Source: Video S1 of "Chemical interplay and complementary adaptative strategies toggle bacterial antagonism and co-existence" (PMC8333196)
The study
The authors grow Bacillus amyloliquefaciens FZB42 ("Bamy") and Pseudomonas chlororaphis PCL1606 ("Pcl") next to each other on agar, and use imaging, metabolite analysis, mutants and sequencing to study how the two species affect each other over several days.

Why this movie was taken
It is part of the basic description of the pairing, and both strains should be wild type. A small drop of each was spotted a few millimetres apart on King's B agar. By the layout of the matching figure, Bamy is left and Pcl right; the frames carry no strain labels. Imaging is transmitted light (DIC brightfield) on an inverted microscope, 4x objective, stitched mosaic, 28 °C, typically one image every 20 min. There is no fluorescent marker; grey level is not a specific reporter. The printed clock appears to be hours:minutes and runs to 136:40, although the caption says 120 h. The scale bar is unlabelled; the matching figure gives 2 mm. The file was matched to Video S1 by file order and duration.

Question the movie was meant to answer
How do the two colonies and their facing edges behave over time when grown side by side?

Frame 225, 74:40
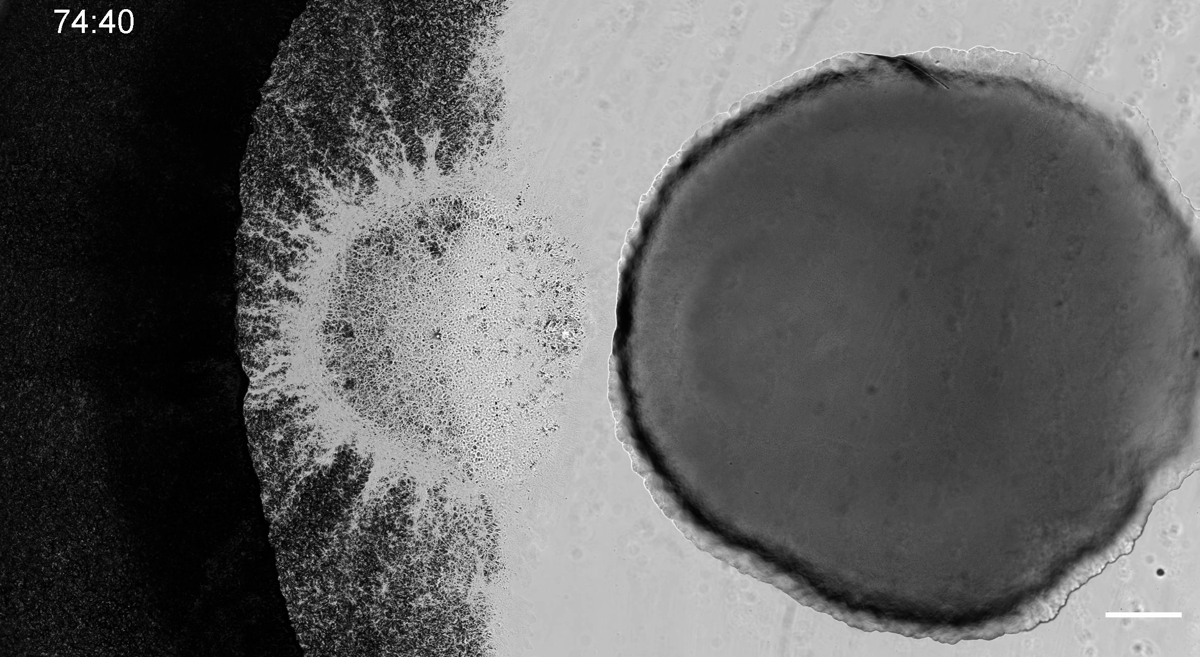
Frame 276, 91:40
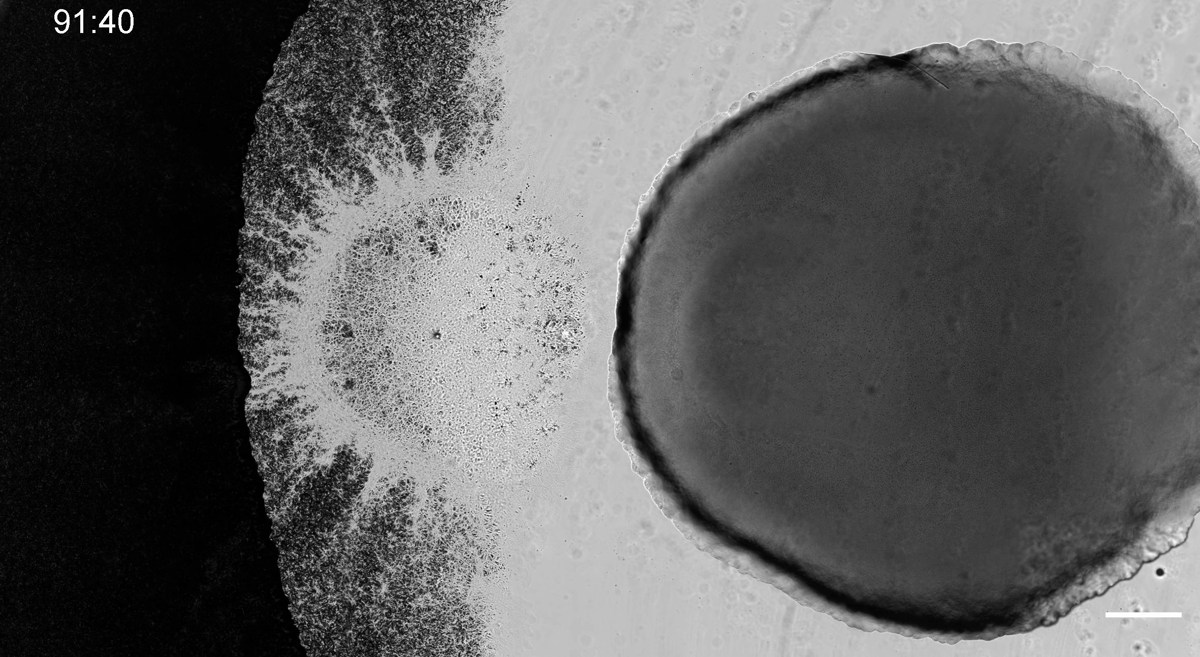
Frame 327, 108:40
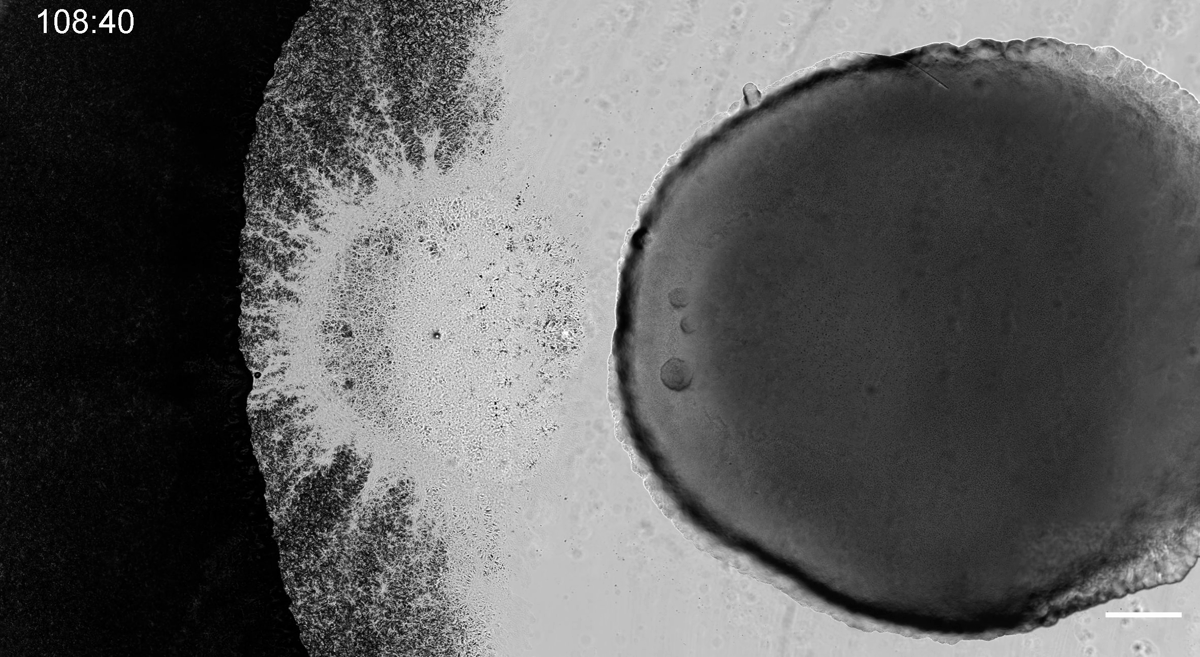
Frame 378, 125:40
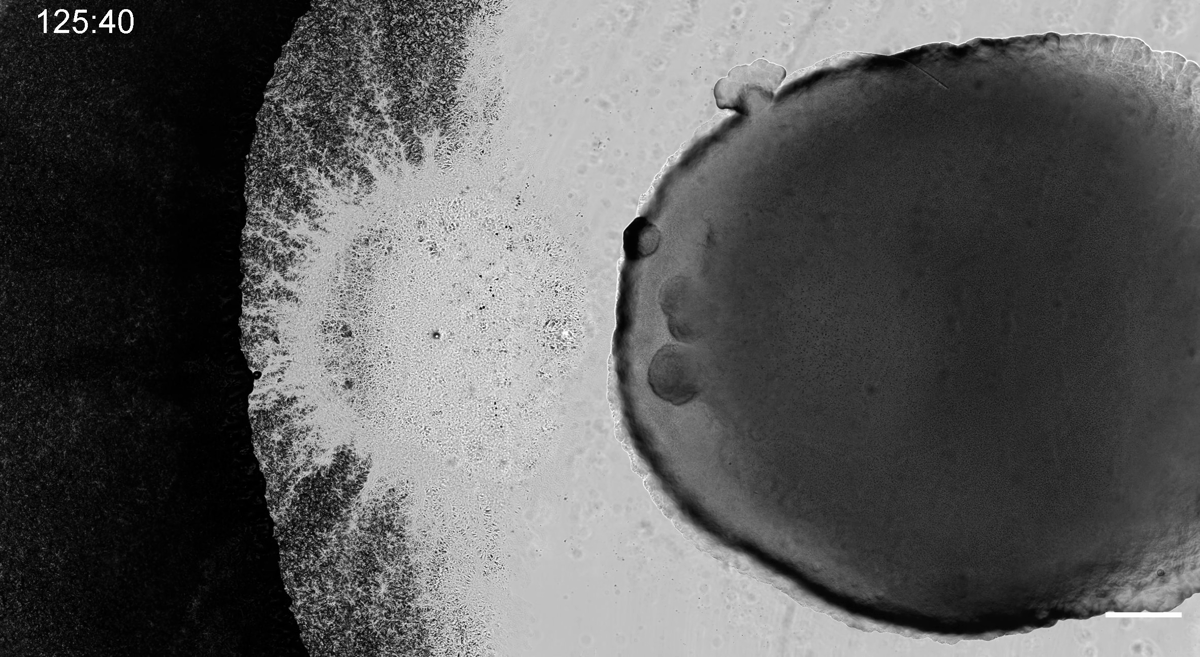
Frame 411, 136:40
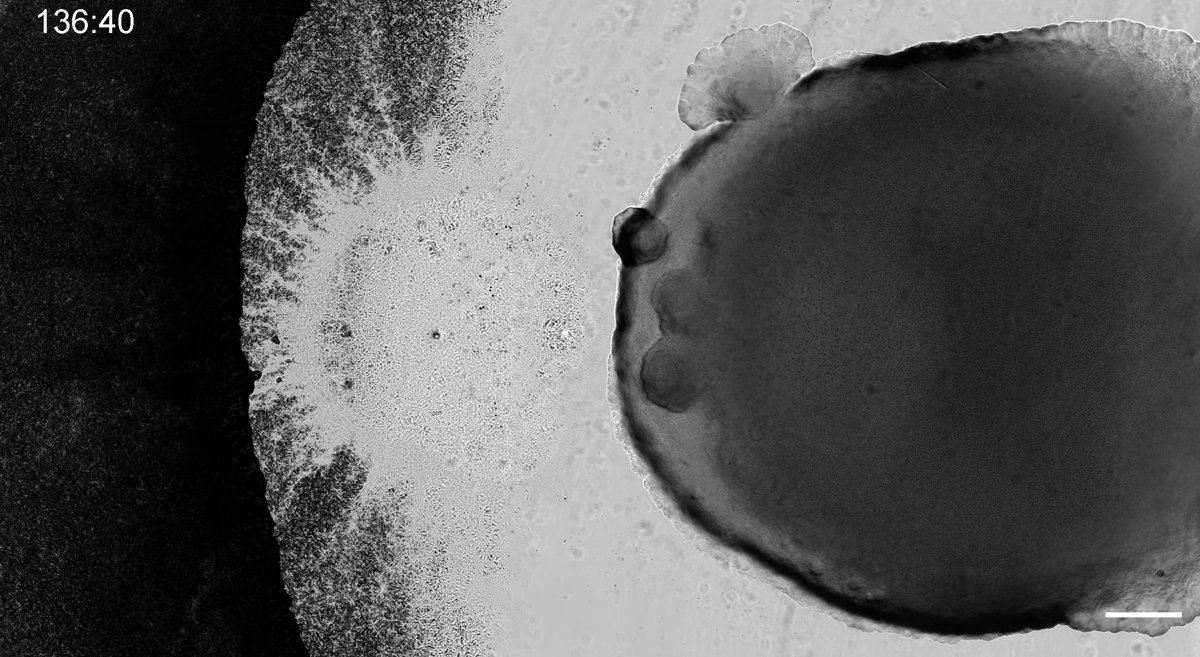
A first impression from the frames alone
Pcl's round foci line up on the buried edge of the original Pcl drop. The three clear spots, and the faint fourth one seen from about 121 h, appear to lie where the facing edge of the Pcl drop was at 04:00 to 07:40, not at random and not on the present rim. No comparable round foci are visible in the thick centre or far side. Drop edges collect extra cells as they dry (established), so this ring holds many old founder cells. The foci could come from variants already present in the inoculum, from the oldest and most starved cells, or from a step in thickness that eases expansion. This position links late escape to how the drop was spotted (inference).

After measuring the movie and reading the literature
Late spots near old drop edge; cause unresolved
Four late round spots in one Pseudomonas colony lie just inside the edge of the original drop, but earlier and later colony outlines fit about as well, and both round spots in the one other usable movie lie well away from that edge, so the old edge is not shown to place them.

What could not be shown comes first. There is no second long wild-type movie, and within this one the old drop edge cannot be separated from later colony outlines. The idea that founder cells at the dried drop edge seed late escape is therefore untested, and the one partial test speaks against it.

The spots are real. Four round patches appear between about 90 and 120 h on the Bacillus-facing side, stay in place and enlarge. They lie 9, 10, 11 and 22 px inside the 07:40 outline: 3 of 4 in the dark drop-edge band, the fourth just inside it. Two further outgrowths sit at the present rim, so the description covers 4 of 6. The spread is tighter than random placement would usually give (P 0.004-0.02 depending on the zone), but this is one cluster in one colony.

The old edge is not singled out. Depth varies by 6.2 px from the 07:40 edge, but by 5.1 and 4.0 px from the 19:40 and 28:00 edges, and 8.0 px from the late rim. Artificial spots in the centre and far side would mostly be detected if equally dark, so the facing side is a genuine preference here; fainter spots are not excluded.

In the delta-gacS movie, two new round spots grow until 114 h, again on the facing side. Both lie 45 px inside the old edge, a quarter of the drop diameter, against 0.03-0.08 diameters in the wild type. Distance behind the visible front is more alike: 0.21-0.28 against 0.24-0.31 diameters. Two things weaken this: it is a mutant whose rim is overgrown, and two diffuse blotches near its far-side old edge, visible from about 10 h, also darken late.

My own first alternative, that spots follow the inner border of the pale zone, also failed: their offset from it varies by 14.6 px. What remains is modest: late patches appear somewhere in the arrested zone facing Bacillus, through which the old edge happens to run. Chance alignment and a founder-ring contribution both stay open.

The authors report spontaneous clones from the leading edge after 90 h and recurring fusA changes in three isolates, taken from overgrowth in the inhibition area. Fig. 1B shows the internal spots; Fig. S6b at 120 h is too coarse to resolve them. Late mutant patches inside ageing Pseudomonas colonies are already known. Whether these spots are mutants or clonal is inferred, not seen. Replicate pairs with different drop sizes and gaps would decide.

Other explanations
1. Founder-cell ring places the foci (about 20%). For: 3 of 4 in the 4-20 px band, C 2 px inside; P(small spread) 0.004-0.02; in mmc6, two dark blotches at depth 15 and 2 px near the far-side old edge darken late, one more strongly than spot g2 (0.058 v 0.036). Against: the 28:00 and 19:40 outlines fit as well or better (SD 4.0, 5.1); 2 of 6 main outgrowths at the rim; 0 of 2 new round mmc6 spots near the edge; those blotches are diffuse and visible from ~10 h, so not late round foci.
2. Chance in a narrow strip (about 25%): ring fraction of the strip 0.26; one cluster, perhaps not independent.
3. Visibility only (about 7%): equally dark spots elsewhere would mostly be seen; faint or buried ones would not.
4. Bubble, dust or stage shift (about 3%): steady growth in place for ~15-45 h, shift about 2 px.

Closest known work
Nearest: PMC8333196 (source, opened): same movie, same late clones; it says leading edge and does not map them on the drop.
PMC9578434 (opened): mucoid rsmE-mutant patches repeatedly emerge on ageing, crowded P. fluorescens Pf0-1 colonies. Same: late patches inside a spotted Pseudomonas colony. Differs: no competitor, no drop-edge mapping in passages read.
PMC4672918 (opened): resistant B. subtilis colonies emerge in a zone lysed by Streptomyces; 50 of 60 only transiently resistant. Differs: species, lysis.
PMC9122948 (opened, word search matched nothing; abstract): founder location and density shape competition in colony biofilms.
PMC10444754 (abstract only): drop-drying deposition patterns affect plasmid spread.
Left as new: only the measured positions of 4 + 2 round spots; no mechanism.

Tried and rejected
My earlier claim that foci follow the inner shoulder of the pale zone: tested in a check, no fixed offset (SD 14.6 px), dropped. Phase correlation on colony texture failed because texture changes; replaced by scratch and dot matching. One registration script failed on a library option. Raw outlines at y=325 carry a thresholding spur, smoothed out before measuring. Dark specks and wrinkles in mmc7 and mmc8, mostly central or far side, not counted as round facing foci. In mmc6, the strongest automatic hits at y~427 and 621 are the overgrown rim. Reading the movie bar as 2 mm: rejected against Fig. 1B.

